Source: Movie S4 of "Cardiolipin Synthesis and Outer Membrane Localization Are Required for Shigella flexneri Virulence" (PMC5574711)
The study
The authors delete S. flexneri genes for making or transporting phospholipids, infect cultured human epithelial cells, and examine how the bacteria behave inside them.

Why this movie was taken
It is a comparison strain, filmed alongside wild type and the clsA (cardiolipin synthase) and pbgA (cardiolipin transporter) mutants. This strain lacks vpsC, a component of the Mla pathway; earlier work showed its outer membrane has altered phospholipids and lipid A. The host is a monolayer of HT-29 human intestinal cells expressing plasma membrane-targeted YFP; the bacteria express CFP. The frames are greyscale on black and show rod-shaped bacteria; host cell outlines are not evident in the first and last frames, so the YFP channel is apparently not displayed. Single panel, spinning-disc confocal Z-stacks rendered in Imaris, one every 2 min for 6 h starting 2 h after infection. Scale bar 10 µm (lower left); a colour bar marked Time is at lower right.

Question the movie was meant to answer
How do vpsC mutant bacteria grow, move and distribute themselves in the HT-29 monolayer over these 6 h?

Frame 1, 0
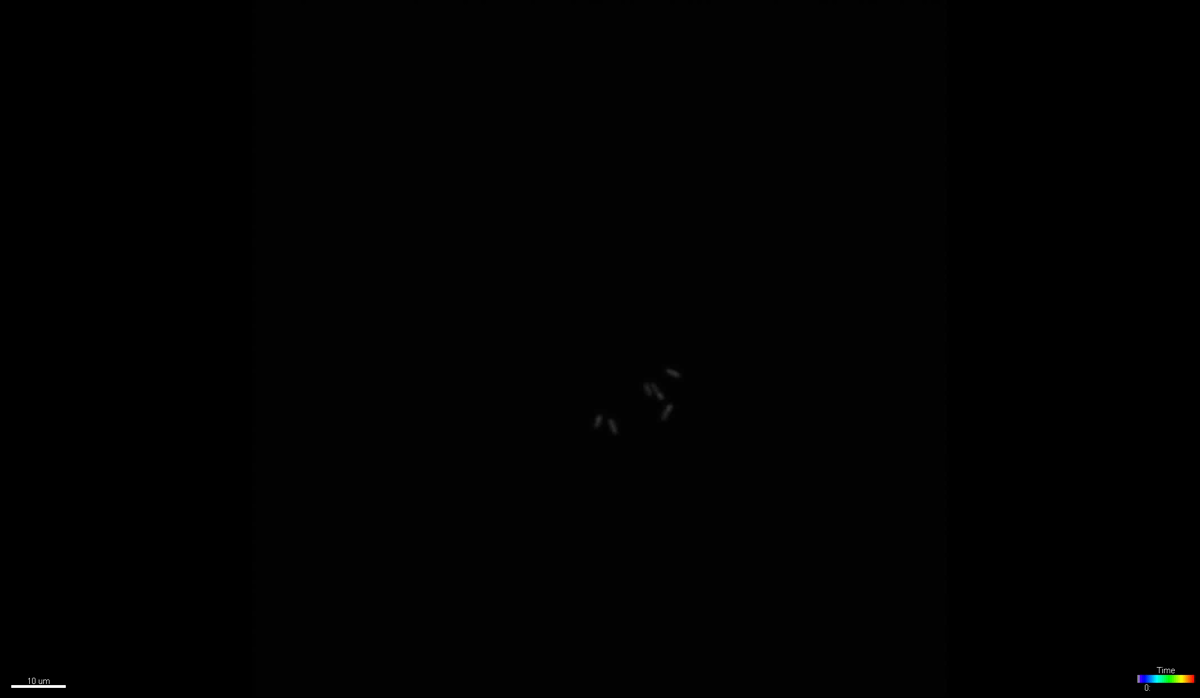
Shigella flexneri invades gut epithelial cells through its type III secretion system, breaks out of the entry vacuole and divides in the host cytosol. From other work, the outer membrane protein IcsA gathers at one bacterial pole and recruits N-WASP and Arp2/3, whose actin tails push the bacterium into membrane protrusions that a neighbouring cell engulfs. The new double vacuole must then be lysed before growth resumes. IcsA placement and secretion both depend on the envelope, so lipid balance could affect spread. The Mla pathway is generally thought to keep the outer leaflet asymmetric, with lipopolysaccharide outside and phospholipids inside; losing VpsC disturbs this. The movie asks whether such bacteria still divide, move and pass between cells.

Two hours after infection, the infection is a small founding group: about six CFP-expressing rods, each roughly 2–3 µm long, scattered over some 15 µm. That is about the width of one or two epithelial cells, but without visible host membranes I cannot assign them to cells or to cytosol versus vacuole. The rods are short and separate, with no filaments, so division has probably been completing normally. Two close pairs may be recent sisters. Motility cannot be judged from one frame, and actin is unlabelled.

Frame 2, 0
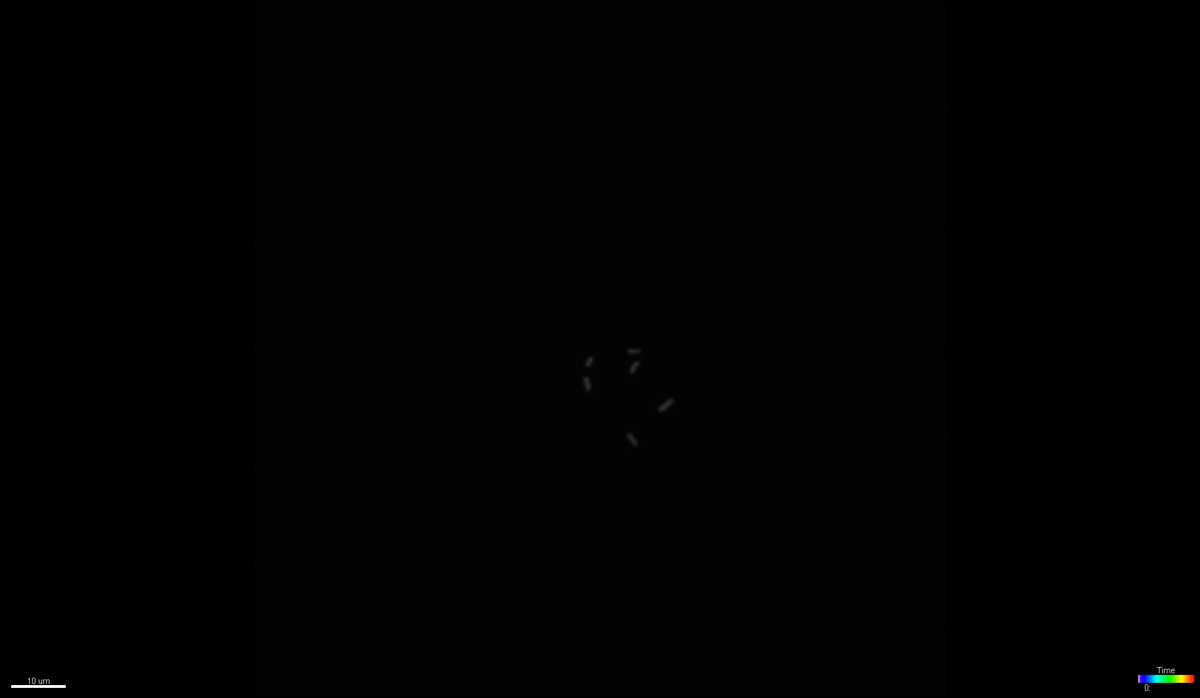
The vpsC mutants are moving within their small infection focus, and their number has not visibly risen. About six rods are present before and after, but they have gone from two loose clumps to an open arc around an empty centre. The rods reorient and shift differently from one another, so drift of the whole monolayer does not explain it. The uppermost rod on the left now lies about 11 µm from the nearest earlier rod, so in the 2 min between images at least one bacterium probably travelled that far, at 5 µm per minute or more.

IcsA-driven actin tails would probably account for this, since growth could not move a rod so far so fast, implying these bacteria reached the cytosol. Actin is unlabelled, though, and host-cell movement could contribute. The empty centre could be a nucleus the rods skirt, but that is a guess. The focus still spans about 15 µm, so spread to a neighbour is not shown. The rods remain short and separate.

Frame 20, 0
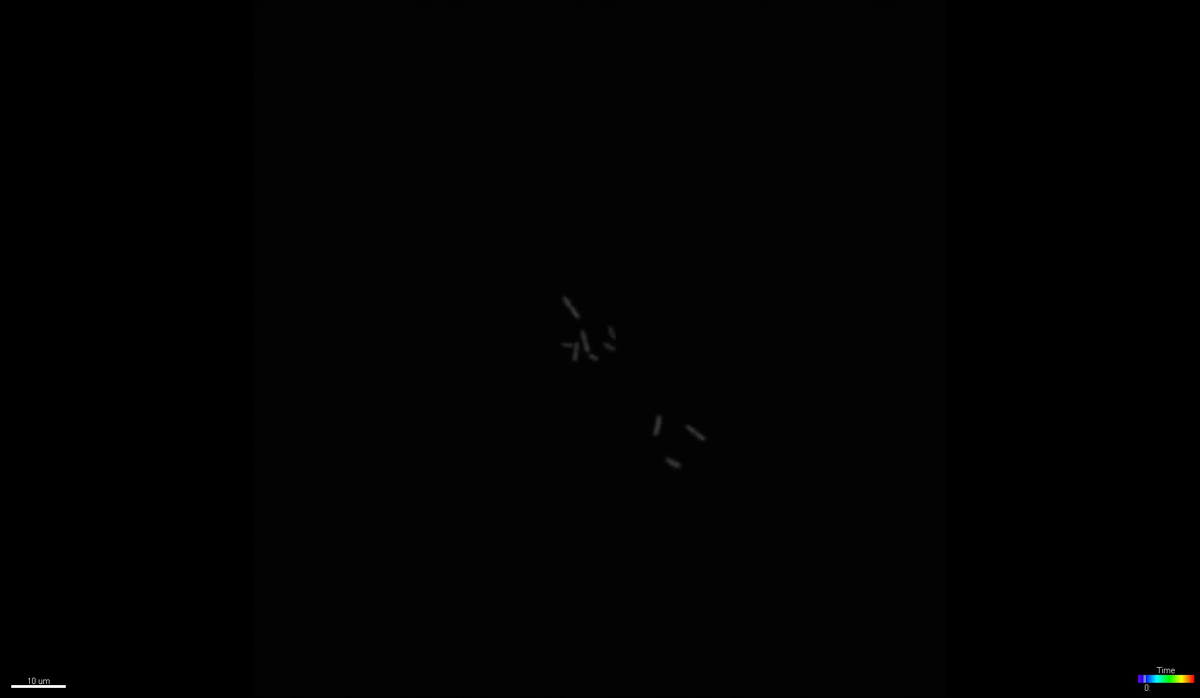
The vpsC mutants are now both multiplying and dispersing: in about 36 min, six rods have become roughly ten and the focus has stretched from about 15 µm to about 35 µm. Septation completes without VpsC: a rod about 5 µm long between the groups bent at midcell and was two separate daughters some 4 min later, and another long rod in the upper group parted into two short sisters. A third rod there, nearly 5 µm long, is probably close to dividing.

Dispersal was not steadily outward. One rod ran about 13 µm in 2 min, too fast for growth, and went on until it lay more than 20 µm from its nearest neighbour, stretching the focus to over 50 µm. An outlying rod then drew back toward the others over about 14 min. That could be actin-driven turning, or a protrusion that collapsed and returned its bacterium, as filmed for wild type in HT-29 cells (PMC4236203). The two groups, about 15 µm apart, probably occupy different host cells, but membranes are needed to prove it. The earlier nucleus idea looks weaker, since rods moved into the empty centre, though they could pass above or below a nucleus.

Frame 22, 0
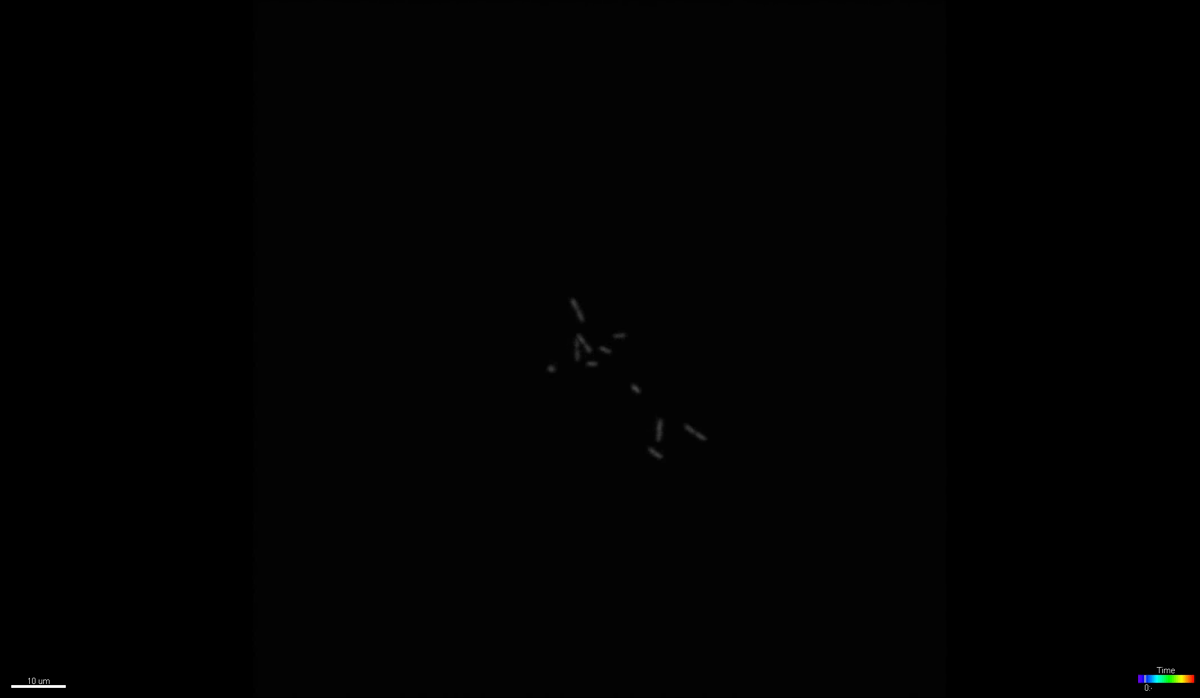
The vpsC mutants are preparing to divide while only some of them move. In the lower group, one rod has held its place, lengthened slightly to about 5 µm and gained a dim waist at midcell, as expected of a forming septum. A rod in the upper group has also lengthened and looks segmented, though overlap could mimic this. The long rod noted earlier, still about 5 µm, has not separated. The count has gone from about ten to eleven, so growth currently outpaces completed division.

Motility is uneven: several long rods barely shifted, while a short one now lies between the two groups, about 9 µm from any earlier rod. Actin-based motility is the likely cause, perhaps with IcsA active on only some bacteria, but tails are unlabelled. Another left the cluster's edge and appears as a dot, probably a rod viewed end-on. The focus still spans about 35 µm, so these moves mostly fill it in, and the gap between groups is a weaker sign of separate host cells.

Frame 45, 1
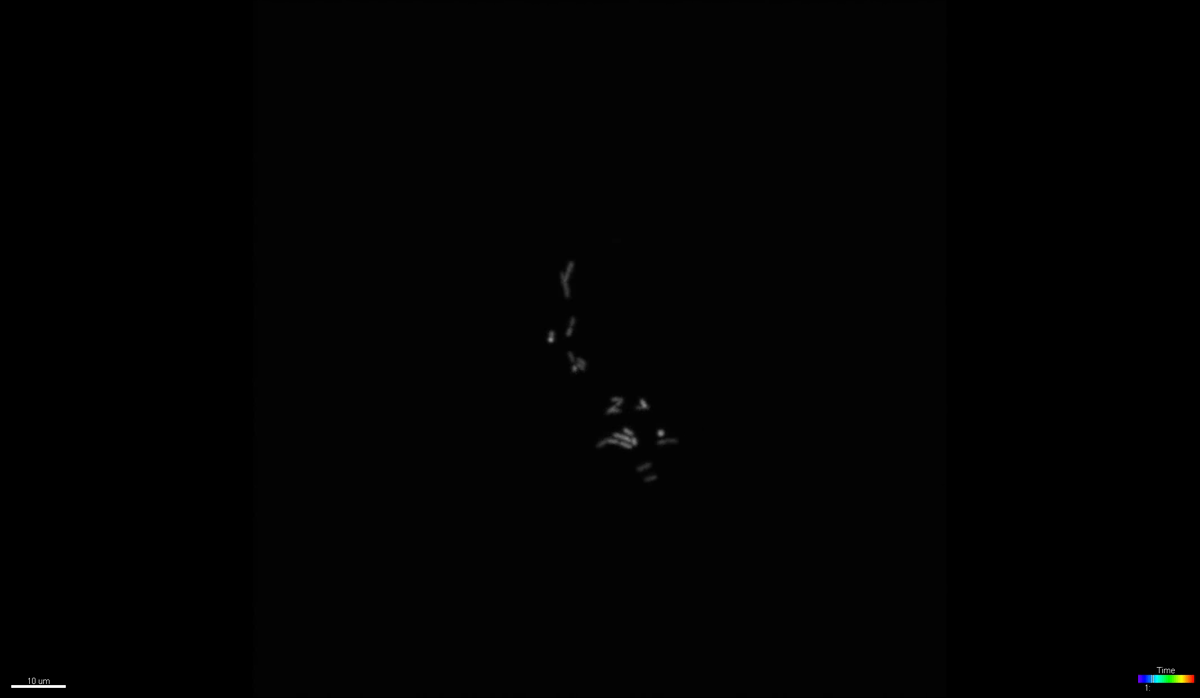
The vpsC mutants have roughly doubled, from eleven to about twenty rods, although overlap makes the count uncertain. The waisted rod in the lower group did split into two angled daughters, confirming that it was dividing. The clock, which counts whole hours, has reached 1; at one image every 2 min, this doubling took roughly 45 min.

The progeny behave in two ways. Most rods beside the lower group's dividing pair stayed put and built a stack of about five parallel bacteria, as expected if sisters divide without productive actin tails; confinement in a vacuole or protrusion is also possible. Others dispersed into the gap between groups, and one ranged beyond the upper edge, stretching the focus to about 50 µm before it shrank to about 42 µm. Motility therefore persists without VpsC, but net spread lags behind growth. Transfer between host cells remains unproven without membranes.

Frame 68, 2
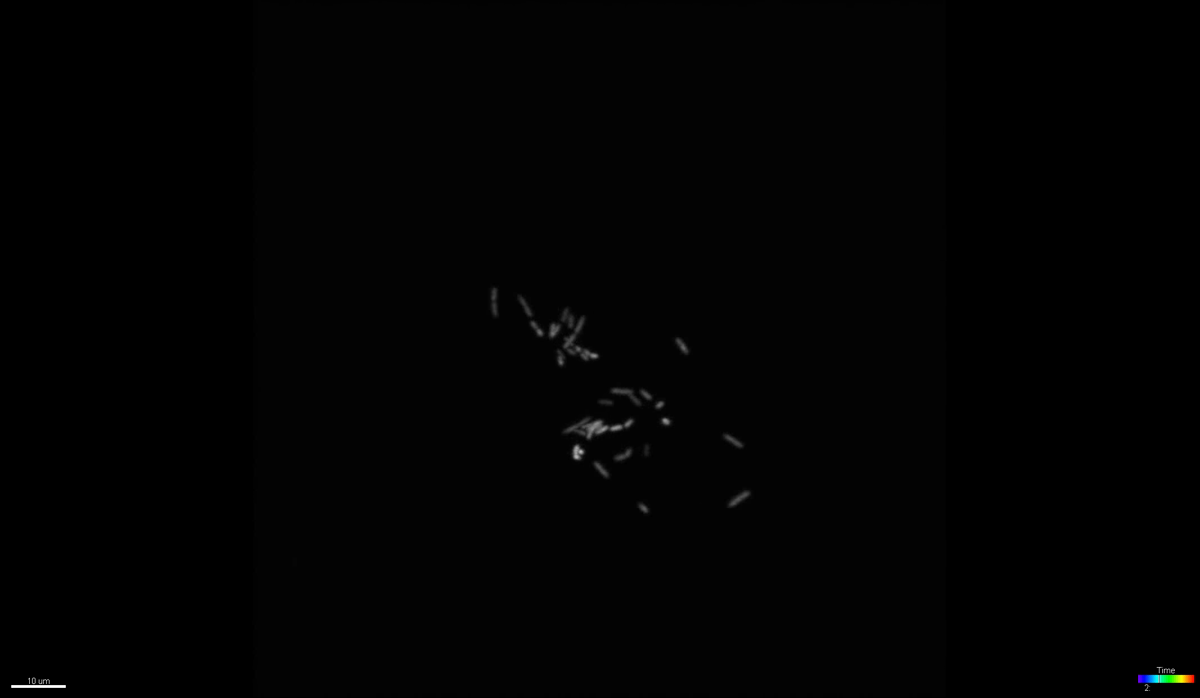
The vpsC mutants are still multiplying at nearly the earlier pace, from about twenty rods to roughly 35 in about 45 min, but dispersal now keeps up. The focus spans about 60 µm and has doubled in width to nearly 50 µm, so my remark that spread lags behind growth no longer holds.

Movement remains back-and-forth. Upper-group rods fanned outward, gathered into a tight cluster, then sent out a few again. A bacterium that ranged far beyond the lower group was soon joined by a second, through division or arrival, and rods have remained in that outlying region. This fits successful entry into another host cell better than a retracted protrusion does, but without membranes it is only probable.

The stationary stack has grown into a ragged band about 12 µm long. Beside it, one bright spot became a compact knot of three or four, perhaps upright rods dividing in place or trapped in a vacuole. Motile and non-motile bacteria thus continue to coexist.

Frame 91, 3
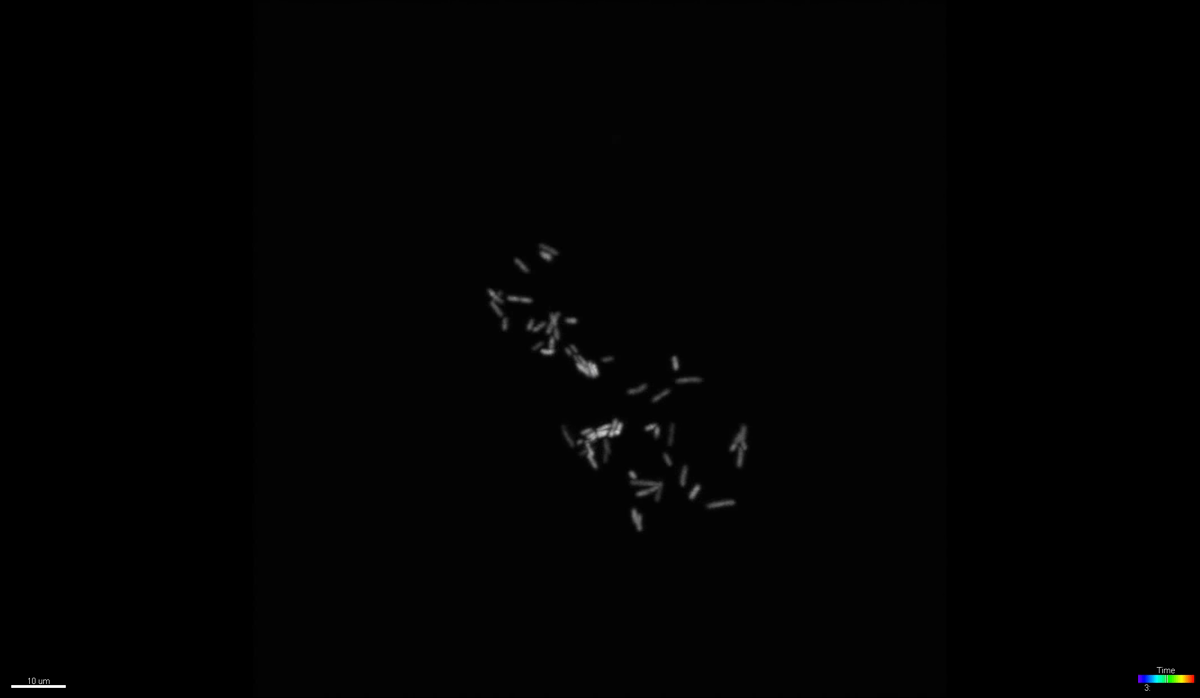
The vpsC mutants keep dividing but now fill the territory they have reached instead of enlarging it. The count rises from about 35 to 50 or more in about 45 min, somewhat short of doubling, although stacked rods hide some, while the focus still spans about 60 µm. A rod nearly 7 µm long with a pale midcell strayed beyond the lower outliers. It then lay some 10 µm back as a V-shaped pair, probably its two daughters, so septation finishes in roaming bacteria too.

Outlying rods are becoming small families: three at the lower group's outer flank, and several at two sites beyond the upper group. Local division strengthens the case for growth in newly entered host cells, though without membranes this is inference.

At the upper group's inner edge, a second packed bundle has formed, probably from siblings lacking productive tails. The compact knot beside the older band opened into separate angled rods, so lasting confinement in a tight vacuole now looks unlikely.

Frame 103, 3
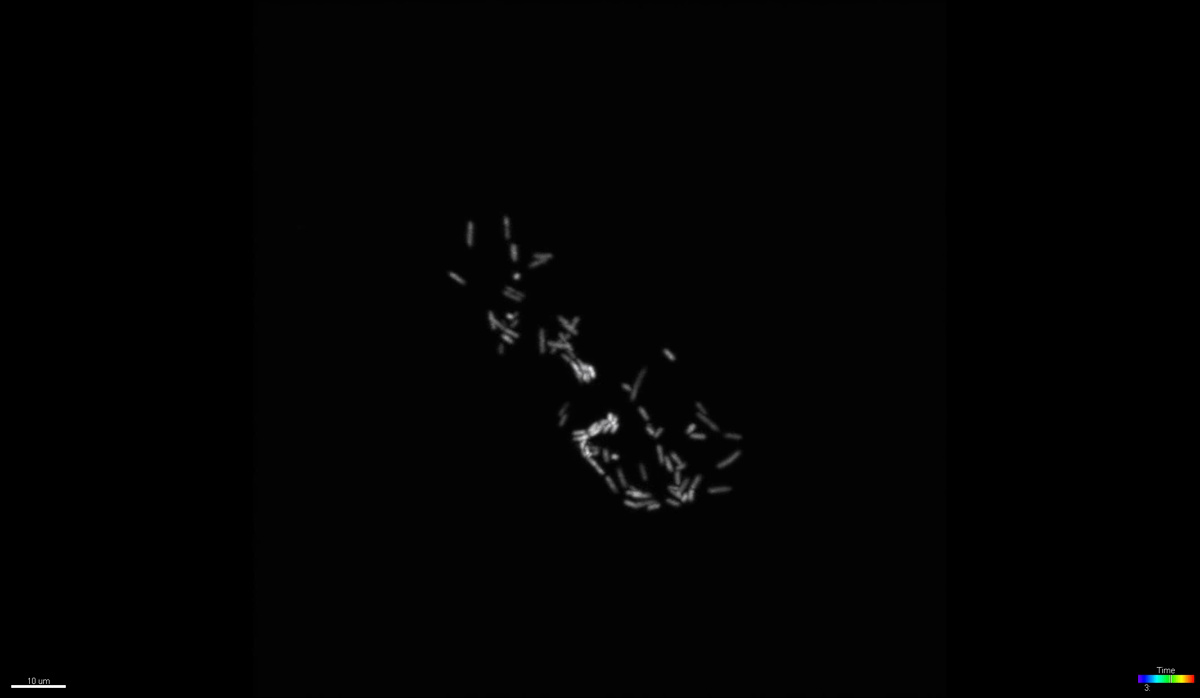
The vpsC mutants are pushing the focus outward again at its upper end, while lower-group bacteria collect along a smooth, curved boundary. The count has risen from about 50 to roughly 65, with overlap limiting accuracy. At the upper end, one rod broke away, others followed and remained outside, lengthening the focus from about 60 to 67 µm. Behind them, the upper group separated into two clusters, perhaps in different host cells.

In the lower group, roaming rods moved outward and stopped along an arc, many lying end to end along it. The tail of the stationary band joined this line within minutes, too fast for division alone. The arc probably follows the host cell's lateral membrane, where actin-propelled bacteria press and glide; membranes are not shown, and no rod now lies beyond it.

The three-rod family on the outer flank scattered and mixed with its neighbours, weakening my claim that it occupied a newly entered cell. The two packed bundles stayed in place, so motile and stationary bacteria still coexist.

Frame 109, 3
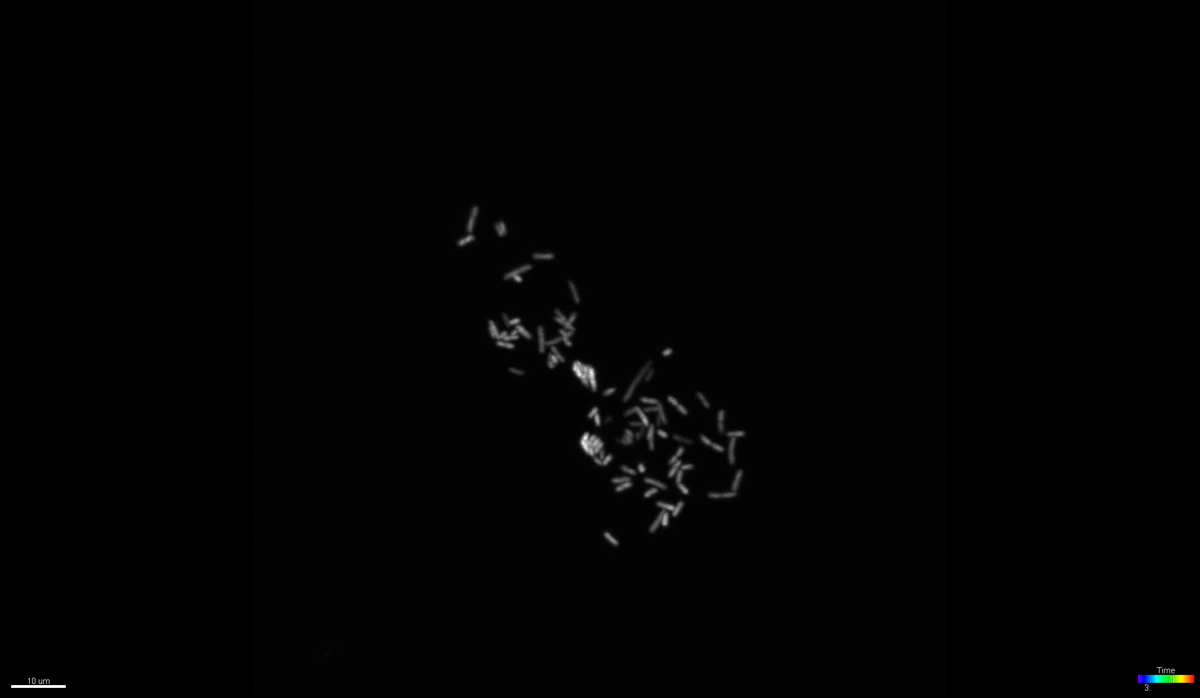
The vpsC mutants in the lower group have broken up their line along the curved boundary, and one has now crossed it. Over about 12 min, many rods turned off the arc and dispersed into the interior. A rod near the edge jumped about 6 µm in 2 min, then turned and remained outside, roughly 9 µm from its nearest neighbour. That speed suits actin-based motility better than growth. If the arc marked a lateral membrane, this bacterium probably lies in a protrusion or a neighbouring cell, but retraction remains possible.

The stationary band also reorganized, shedding rods from its ends while its core condensed into a compact knot. I called this bundle fixed, which now looks too strong: some members can apparently gain motility or be pushed out, although host cytoskeletal movement could contribute. The upper bundle stayed put.

Between the groups, a dim rod has lengthened from about 7 to 9 µm without a visible gap, so its division may be late. The count rose to perhaps 75, as expected over so short an interval, so redistribution explains most of the change.

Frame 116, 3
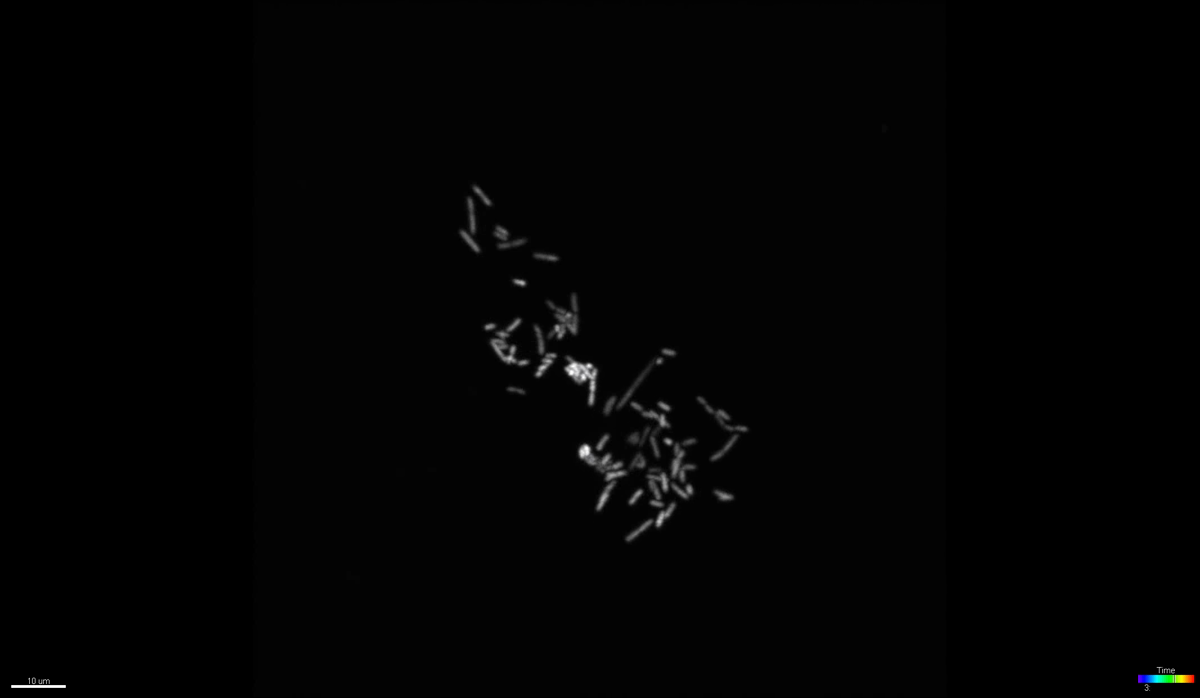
The vpsC mutants are trading bacteria between parts of the focus, and the lower-group rod that had crossed the presumed boundary has come back. It stayed outside for several frames, then drew 6–8 µm inward over some 6 min, ending beside its neighbours. This looks more like a protrusion that retracted, or a rod that turned within one cell, than successful entry next door, so I withdraw that as the likelier reading. Another rod now points outward from the same edge.

At the upper end, a few bacteria appear to travel about 10 µm outward and join the outermost rods. That family is therefore growing partly by arrival, weakening my case that local division alone built it.

The dim rod between the groups keeps lengthening, to 11 µm or more, and still shows no gap, although a small rod now lies at its tip. It is far longer than its neighbours, so septation is probably delayed in this bacterium.

The older knot has unravelled into a fan of separate rods around one bright remnant. The upper bundle stays packed, with rods now in single file below it, perhaps along a host membrane. The count is perhaps 80–85, so movement explains more of the change than division.

